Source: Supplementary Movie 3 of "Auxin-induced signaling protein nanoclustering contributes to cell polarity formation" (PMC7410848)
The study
The authors image fluorescently tagged plasma-membrane proteins in the puzzle-piece-shaped epidermal (pavement) cells of 2-3-day-old Arabidopsis cotyledons, track the particles they form, and test how auxin, sterols and microtubules relate to them.

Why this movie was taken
It is part of the basic description of flotillin1, a protein whose mammalian counterpart is associated with cholesterol-rich membrane domains, and it shows how particles were measured. Flotillin1-mVenus (green) is expressed from its own promoter; no drug or hormone treatment is stated for this movie. TIRF microscopy of the outer cell surface, 10 frames per second, 100 frames; the printed clock runs from 0 to 9.9 s. Three panels show the same field: left, the fluorescence alone; middle, the same with grey spheres marking particles detected by software and their measured size; right, the same with particle trajectories as lines coloured by time (colour bar, blue to red). A scale bar is drawn in each panel, but its length is not known here.

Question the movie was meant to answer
How do flotillin1-mVenus particles at the plasma membrane behave over seconds, in position, size and number?

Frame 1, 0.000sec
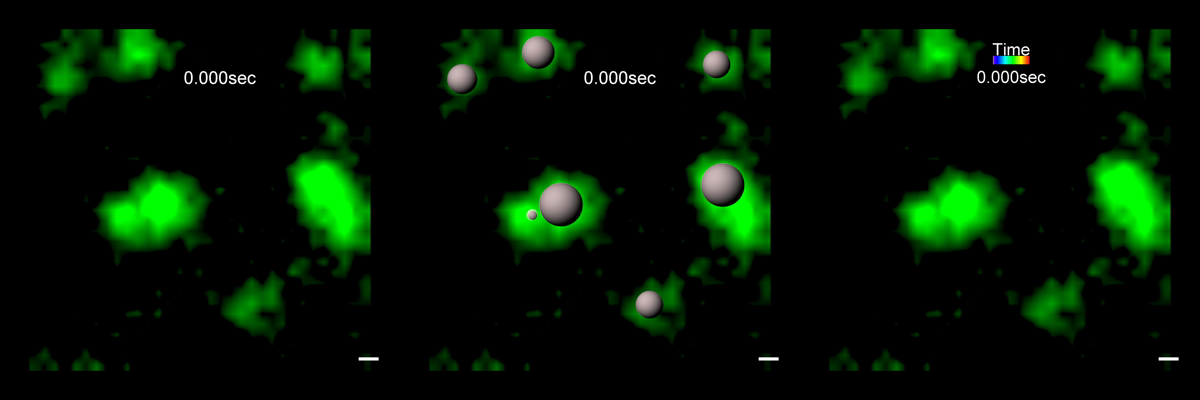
Flotillin1 is concentrated in a few discrete patches at the outer plasma membrane of a cotyledon pavement cell, with little detectable protein between them. Flotillins are known to sit on the cytoplasmic face of the membrane, where they oligomerise into scaffolds associated with sterol-rich domains. In Arabidopsis, earlier work also links flotillin1 to a clathrin-independent route of endocytosis [PMC7084554]. Plant plasma-membrane proteins often diffuse slowly, in part because the cell wall and cortical cytoskeleton restrain them [PMC6601011], so a flotillin1 cluster may stay in place for seconds while its molecules exchange or its neighbours merge with it.

At time zero the software detects seven particles, and they differ widely in flotillin1-mVenus content. Two assemblies, one central and one near the field's edge, are far brighter than the rest and probably hold more molecules, although both saturate the display. Both are elongated. The central one has two intensity peaks, detected as a large and a small particle: two neighbouring clusters, one splitting or a pair fusing, which a single frame cannot tell.

The companion Supplementary Movie 2 contains this same patch, and its stated 2 µm bar makes the bar here about 0.25 µm and the field about 4 µm. A cluster roughly two bars wide is therefore near the diffraction limit, so apparent areas overstate true domain sizes. No trajectories exist yet.

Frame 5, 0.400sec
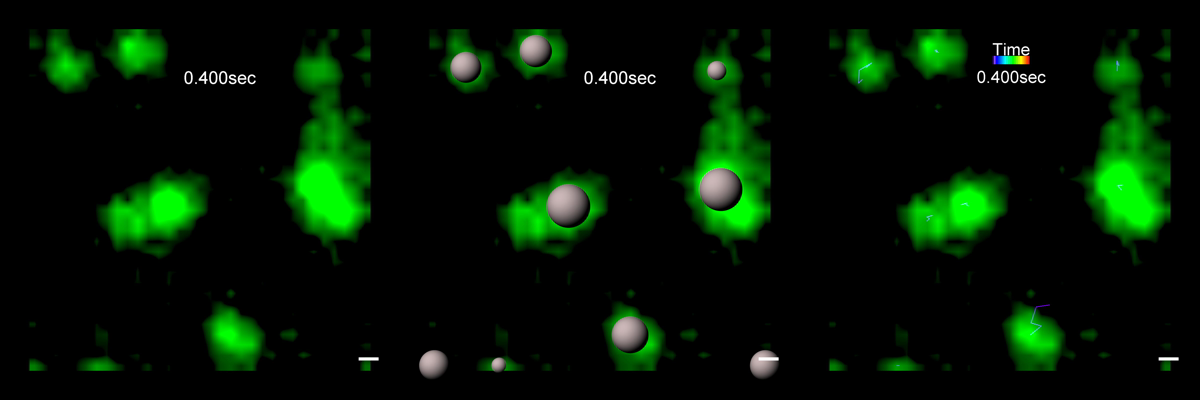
Flotillin1's two brightest assemblies stay essentially anchored over these 0.4 s, while a smaller cluster below them is more mobile. The bright assemblies' tracks are only tiny knots, as expected if large scaffolds are restrained, perhaps by the wall or cytoskeleton, though the movie does not identify the tether. The edge assembly is not a simple spot: it has a second lobe toward the field's edge, detected separately at 0.1 s. The smaller cluster shifts by roughly two scale-bar lengths (about 0.45 µm) toward the lower field edge, along a jagged path that skirts the central pair and takes it only slightly farther away. It also looks brighter and more compact than at the start. It may be diffusing while gaining flotillin1, but so few steps cannot exclude directed motion, and its dim, ragged first image makes its starting position uncertain.

The central pair keeps two peaks, so neither fusion nor separation has occurred. Its detected sizes swap at 0.1 s and then swap back, so the earlier large-versus-small distinction is unreliable. A faint particle between the bright assemblies is detected only at 0.3 s; it could be a brief cluster or noise.

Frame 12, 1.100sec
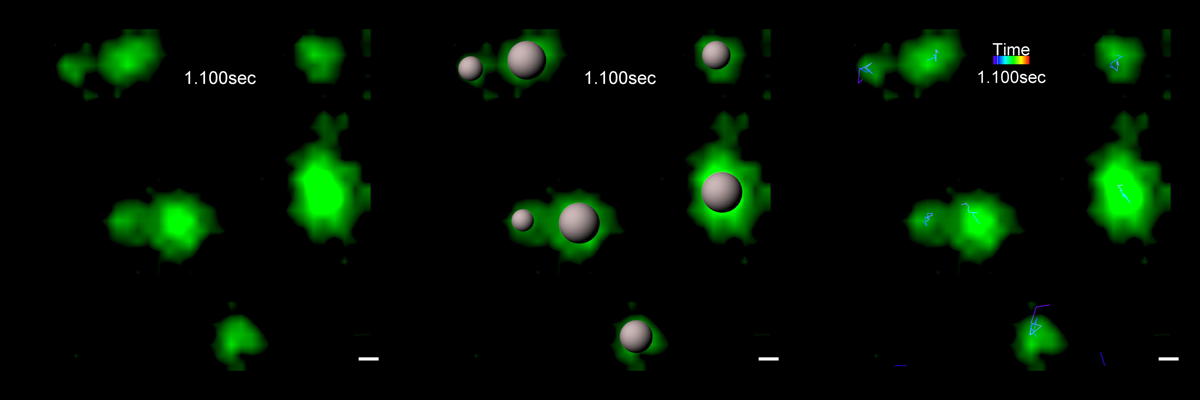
The two central flotillin1 clusters are drifting apart, which weakens the idea that they were fusing. The distance between their peaks grows by about half over 0.7 s, mostly because the brighter member moves roughly one scale-bar length, so calling it "anchored" was premature. Their signals still touch, so this could be one assembly splitting or two neighbours diffusing separately.

The bright edge assembly keeps its place but changes shape. Its brightest point sits in the lobe near the field's edge from 0.6 to 0.9 s and then returns to the main body as that lobe fades. Its detected centre makes a brief excursion at 0.8 s for the same reason, so this is flotillin1 redistributing or fading within one assembly rather than a particle bouncing in a cage.

The mobile lower cluster no longer advances: its path folds back on itself, which argues against sustained directed transport. It also dims from about 0.8 s, so its earlier brightening was not lasting growth. Molecular exchange, slight axial movement in the thin TIRF field or noise could each explain this.

Faint particles at the lower edge come and go and are undetected by 1.1 s. They may have left the field or fallen below threshold; endocytosis cannot be inferred.

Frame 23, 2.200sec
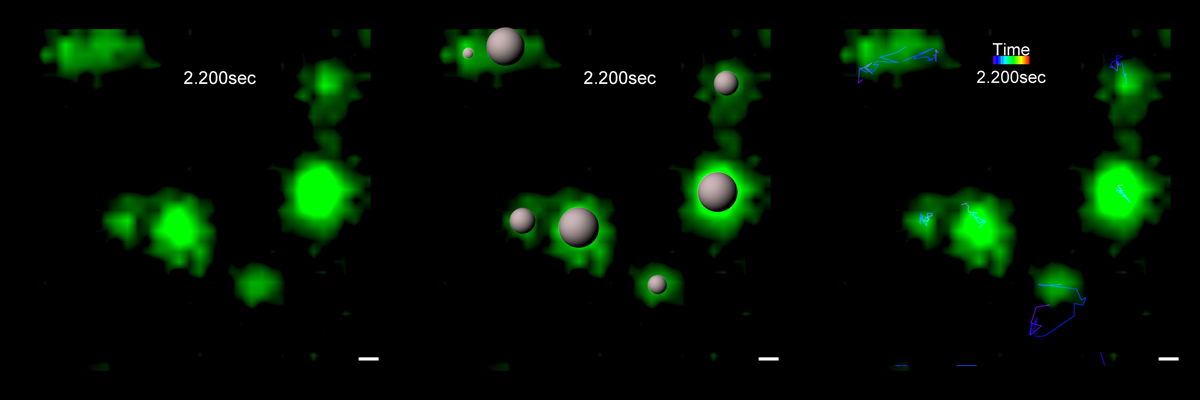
Flotillin1's smaller clusters keep rearranging while its brightest assemblies hold their places, so mobility differs between particles in the same patch of membrane. The mobile lower cluster travels sideways and up until about 1.6 s, then doubles back, ending near its first tracked position and closer to the central pair. This looping path fits diffusion better than transport along a track. It turns dim and ragged at 1.8 s but recovers by 2.0 s, so that fading was not loss from the membrane.

The central pair's spacing has barely changed since 1.1 s, so the earlier "drifting apart" was a brief shift, not progressive splitting. The edge assembly continues to lose its outer lobe and grows rounder without leaving its site.

The upper-left pair blurs into one dim, elongated signal, detected as one particle at 2.0 s and two again at 2.2 s. Fusion is unproven, and the long track crossing it may reflect swapped identities. The upper-right cluster shifts about one and a half scale-bar lengths toward the bright edge assembly. It dims only briefly and is as bright as before by 2.2 s. Faint flotillin1 signal appears intermittently between them, but they remain separate.

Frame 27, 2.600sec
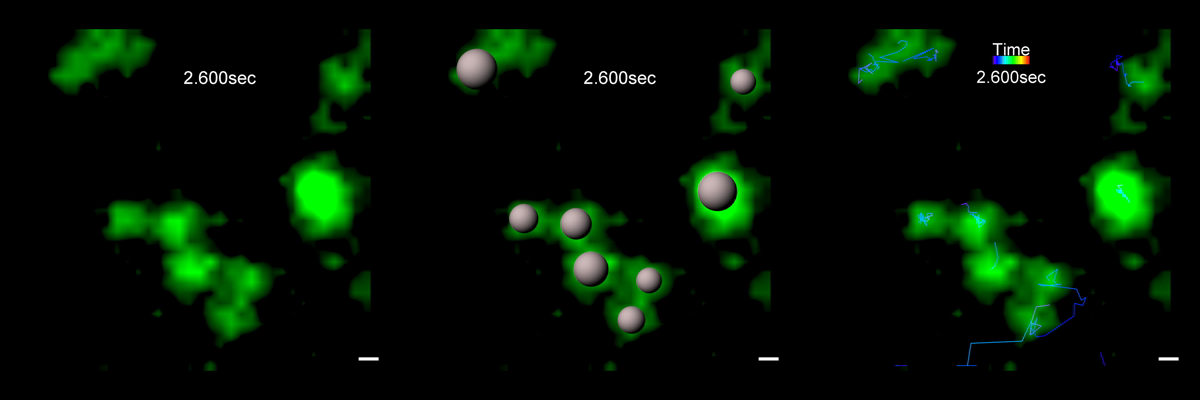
Flotillin1's bright central assembly resolves into two clusters between 2.2 and 2.4 s, so it was not one stable, restrained scaffold as I had described it. One peak stays near the original site while the other ends about two scale-bar lengths (0.5 µm) away, toward the lower cluster. Both are dimmer than the former core. The change takes only two frames, too abrupt for gradual photobleaching, whereas the edge assembly saturates the display and so cannot serve as a brightness control. A scaffold may have divided its flotillin1, or two overlapping clusters may have moved apart; the frames cannot separate these.

Meanwhile, a cluster appears at the lower field edge at 2.3 s and ends roughly four scale-bar lengths (1 µm) away by 2.6 s, stopping against the lower cluster. If its track links a single particle, it is far faster than its neighbours, perhaps a vesicle just beneath the membrane, though that is a guess.

The central pair and these three clusters now form a touching chain, yet five peaks persist, so this is contact rather than fusion.

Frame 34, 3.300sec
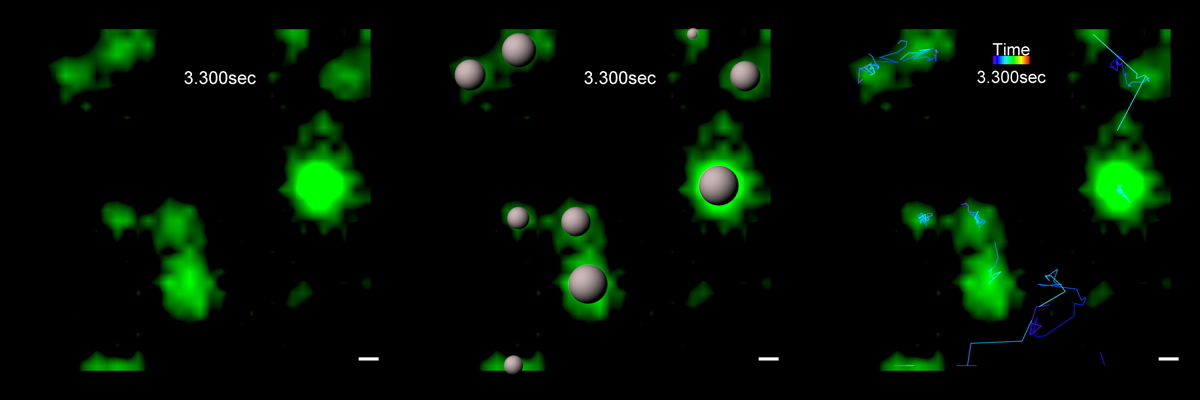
Flotillin1's chain of touching clusters comes apart, leaving the central pair plus an enlarged lower neighbour. The fast cluster's contact was brief: it is gone from its stopping point by 2.7 s. Dim signal appears just then on the far side of the mobile cluster and is detected as a separate particle at 2.8 s, so it may have slipped past rather than been absorbed. The mobile lower cluster changes shape, broadens against its inner neighbour at 3.1 s, and is no longer separate at 3.3 s. The neighbour is then brighter and elongated, consistent with fusion. However, a faint particle at the lower edge at 3.2 s could instead be the mobile cluster leaving, so loss and merger remain possible.

The two clusters that emerged from the former central core sit farther apart than at 2.6 s, though still touching. The upper-left pair is again detected as two, weakening the case for its fusion.

A flotillin1 particle bridges the upper-right cluster and bright edge assembly at 3.2 s, then disappears. The assembly may have absorbed it, but fading is equally plausible. The long new track there probably swaps neighbouring particles' identities, so it is poor evidence for rapid transport.

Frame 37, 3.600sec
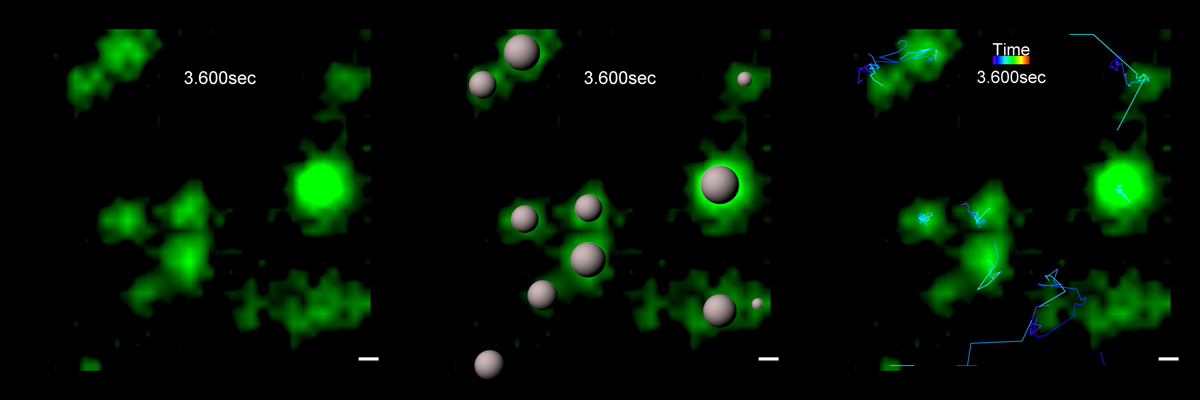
Flotillin1 sweeps into the membrane below the bright edge assembly, probably in a moving body rather than a new domain. A faint fleck there is a compact spot by 3.4 s, and by 3.6 s a broad, dim, ragged band spans about seven scale-bar lengths (1.7 µm) and reaches the field's edge. In the companion movie of the same patch, which covers more membrane and twice as many time points, bright signal lies just outside this edge immediately beforehand and crosses inward. Each frame here blends two of those, so a fast-moving compartment would be smeared into such a band. The neighbouring edge assembly stays compact, so the whole plane has not shifted. A vesicle or endosome beneath the membrane fits better than one membrane cluster diffusing outward, though no compartment marker is present.

The enlarged lower neighbour spreads and dims at 3.5 s, then resolves into a main peak and a dimmer side particle at 3.6 s. This weakens my suggestion of fusion: the two clusters may only have overlapped, although the side particle's identity is uncertain.

The lower-edge cluster fades almost completely, perhaps by leaving the field.

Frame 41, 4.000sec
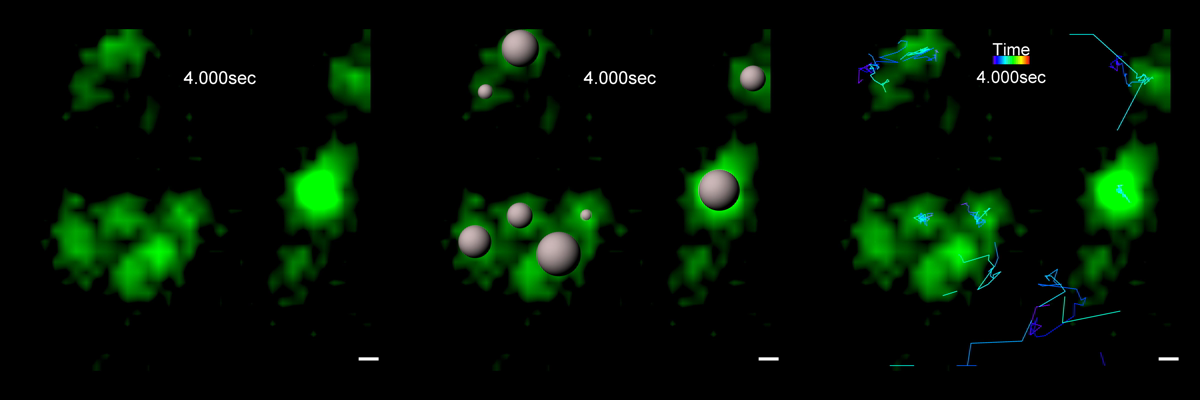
Flotillin1's broad band below the bright edge assembly is short-lived, so it was not a new stable membrane domain. By 3.7 s its centre lies about three scale-bar lengths (0.8 µm) farther toward the central group, continuing the inward direction of its arrival. It then shrinks to a small patch and is no longer detected as a particle by 3.9 s, although faint signal remains. This fits a compartment passing along and then out of the TIRF layer better than small clusters gathering in place. Delivery to the membrane is not shown, and uptake cannot be inferred from the loss.

The central clusters meanwhile crowd into a wider patch. Their lower member moves inward by about one and a half scale-bar lengths, and its side particle stops being detected, although two peaks reappear there by 4.0 s, so overlap is likelier than fusion. The leftmost cluster elongates at 3.9 s and resolves into two by 4.0 s, either by dividing or by gaining a neighbour. One daughter position stays near the old track. The edge assembly remains in place, so this rearrangement is local.

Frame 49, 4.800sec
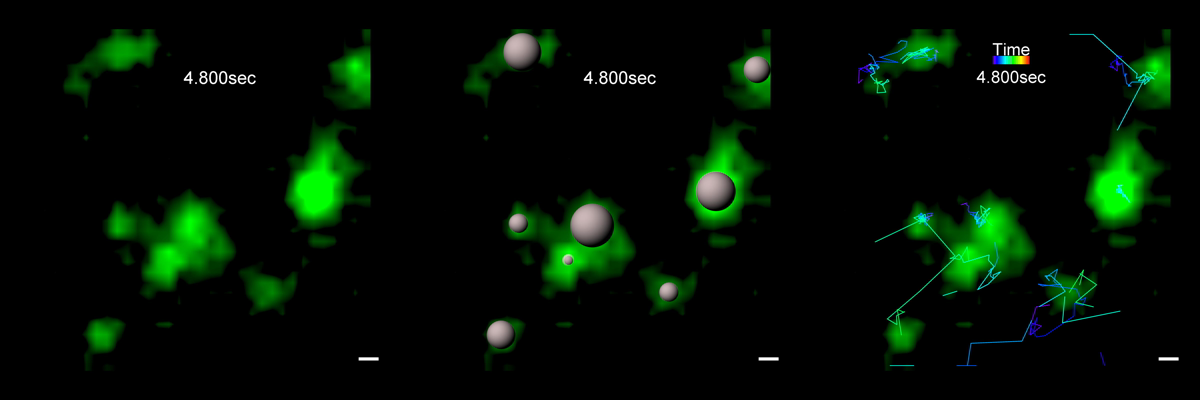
Flotillin1's central group loses one cluster while three others stay in contact, and a smaller piece breaks away. The lower of the two peaks seen at 4.0 s moves to the group's lower-left flank at 4.1 s and is clearly separate by 4.2 s, about three and a half scale-bar lengths (0.85 µm) from where it began; it then shifts only modestly until 4.8 s. Because signal is visible at each stage, departure from the group is likelier than a new cluster appearing, although its track wrongly starts from the lower central member, which stays behind. A quick displacement followed by local wandering could mean release from restraint and recapture.

The leftmost cluster disappears by 4.1 s and its track jumps to a neighbour, so my suggestion of division at 4.0 s did not yield two lasting clusters.

By 4.8 s the upper-right central member brightens against the lower one, but both peaks remain. The detected sizes swap abruptly, probably reflecting how the overlap is divided rather than bulk protein transfer.

Below the anchored edge assembly, flotillin1 fades near 4.5 s but recurs as a compact particle, so that area was not cleared after the transient band.

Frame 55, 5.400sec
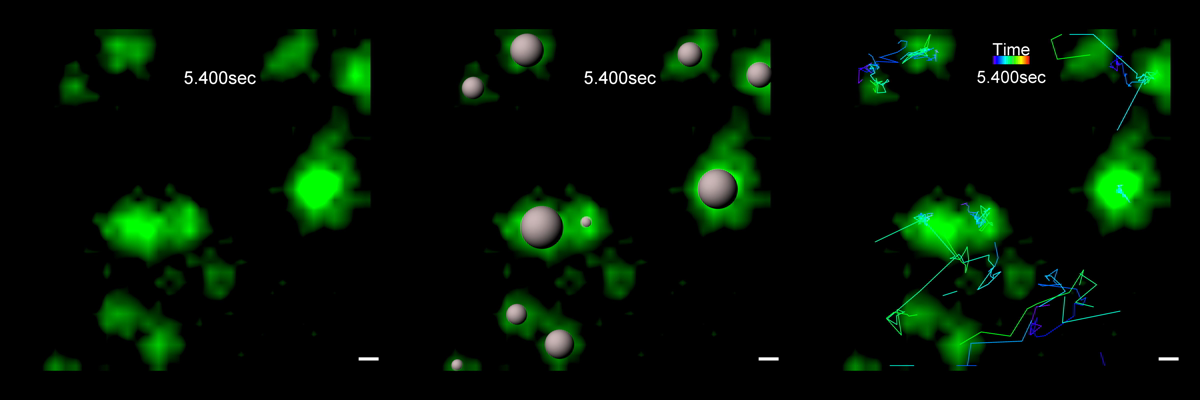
Three central flotillin1 clusters consolidate into a compact two-peaked assembly, while a neighbouring particle makes the steadiest journey so far. The lower member holds its place until 5.1 s, then shifts about two scale-bar lengths into the gap between the left and upper-right members. By 5.4 s the merged left part is brighter than either contributor was, consistent with fusion. Overlap alone could also add their signals, and earlier apparent fusions here came apart again. A dim piece remains on the flank, so not all the flotillin1 joined.

The particle below the edge assembly enlarges by 5.0 s, briefly touches the group at 5.1 s, then continues to the lower-left cluster. It covers about six scale-bar lengths with little backtracking. Such persistence fits simple diffusion less well than the earlier looping path did; a vesicle or compartment just beneath the membrane is possible, but no motor or filament is visible.

A new cluster enters from the upper field edge near 5.1 s, whereas the edge assembly stays anchored.

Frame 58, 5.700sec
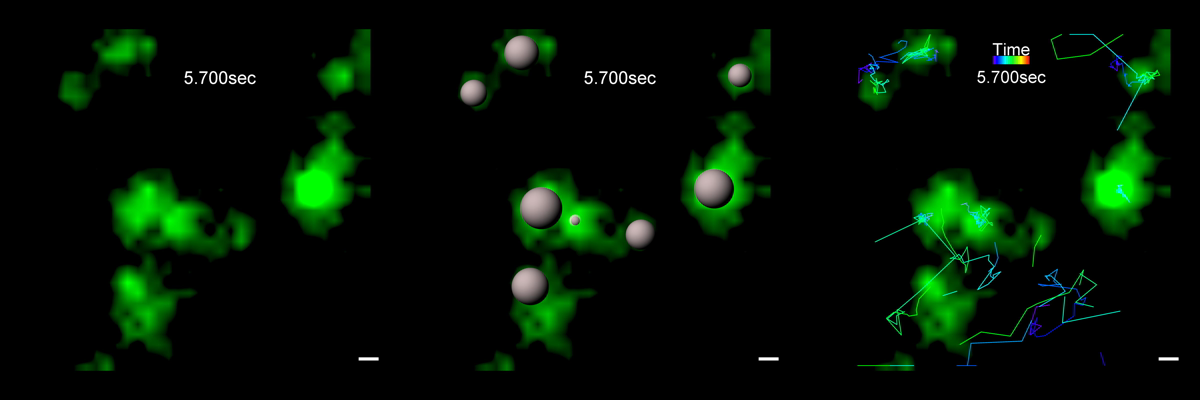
Flotillin1's central assembly does not settle into one scaffold. Its two peaks persist and shift against each other, and by 5.6 s the left part has lost the extra brightness I took as consistent with fusion, so temporary overlap now looks likelier. The dim flank piece behaves as a cluster of its own: it brightens enough to be detected at 5.5 s, then shifts about one and a half scale-bar lengths until faint signal joins it to the assembly.

The lower-left cluster moves a similar distance toward the centre and brightens. The steady traveller beside it fades below detection at 5.5 s and its track ends. Signal nearby by 5.6 s could be the same particle recovering, so neither fusion nor uptake is shown.

The newcomer at the upper field edge briefly overlaps the upper-right cluster. By 5.7 s only a smaller, dimmer particle remains, which argues against simple merging with all the protein retained; the newcomer's track leads back to the field edge. The bright edge assembly stays anchored.

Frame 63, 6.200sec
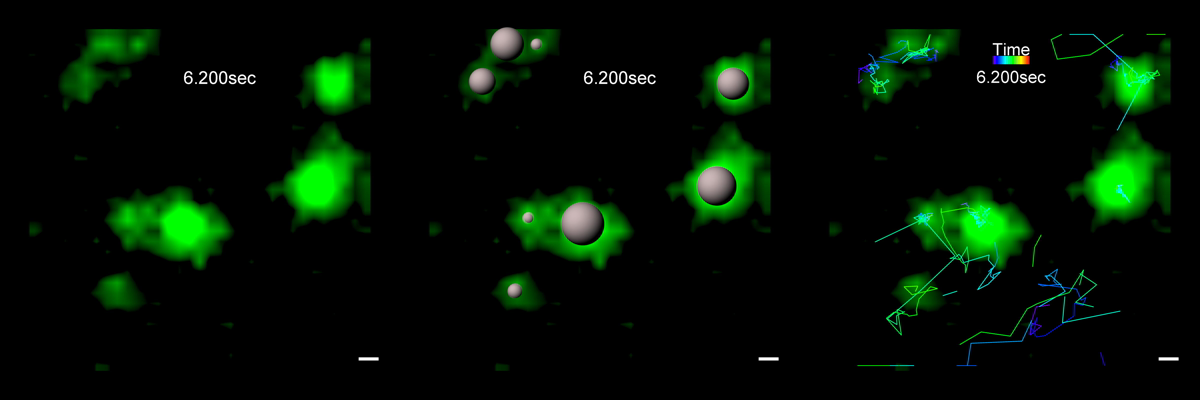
Flotillin1 becomes concentrated in one dominant central cluster as its surroundings are depleted. The flank piece is no longer detected at 5.8 s. The lower-left cluster spreads until it touches the central assembly, then shrinks sharply by 5.9 s, just as the assembly rounds up into one detected particle. Nearby clusters may have fed it flotillin1, but they could also have dispersed or left the TIRF layer independently.

The consolidation is incomplete: two peaks are detected again from 6.0 s. By 6.2 s the right one is compact and much brighter, while the left is dim. The main track crosses about two scale-bar lengths from left to right, so either a bright cluster moved past a dimmer neighbour or the software switched to the brightening right member.

The upper-right cluster, dim at 5.7 s, is joined by a particle at the field edge at 5.8–5.9 s. It is then detected alone and brightens into a compact spot by 6.2 s, which is consistent with fusion, although overlap or focus could also explain it. Some clusters brighten while others close by fade, so these changes are local; bleaching could not produce the gains.

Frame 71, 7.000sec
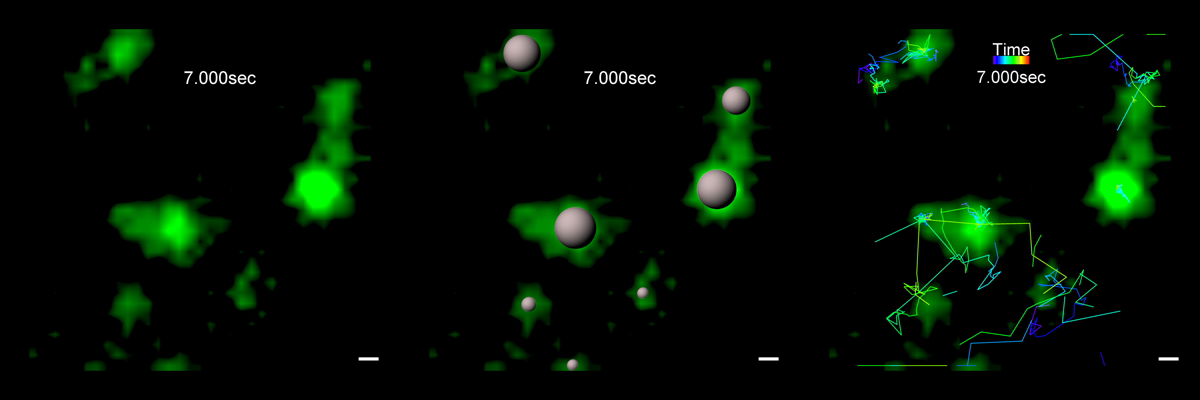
Flotillin1's upper-right cluster does not keep its compact form: from 6.2 to 6.4 s its bright peak shifts about two scale-bar lengths to the field edge, and by 6.5 s only dim signal is left inside. In the companion movie of the same membrane it broadens against a neighbouring cluster just outside this field. The bright flotillin1 therefore probably passed out of view, and fusion at 6.2 s is weakened. A dimmer particle is detected at the old site from 6.6 s, linked to the edge assembly by faint signal through 7.0 s. The assembly stays anchored and two particles remain, so transfer is not shown.

A faint patch spans the gap between the edge and central assemblies at 6.5 s, stands alone at 6.6 s and abuts the central assembly at 6.7 s. At 6.8 s it lies below the assembly's flank, and by 6.9 s it is a separate particle more than three scale-bar lengths from its contact point. These steps fit one mobile cluster or vesicle brushing past. The long straight track leading to it is still false, because it jumps from the lower-left cluster, undetected at 6.7 s.

That cluster briefly touches the central group, then separates. By 7.0 s the central pair is detected as one particle but is dimmer than at 6.2 s, so consolidation has not added flotillin1.

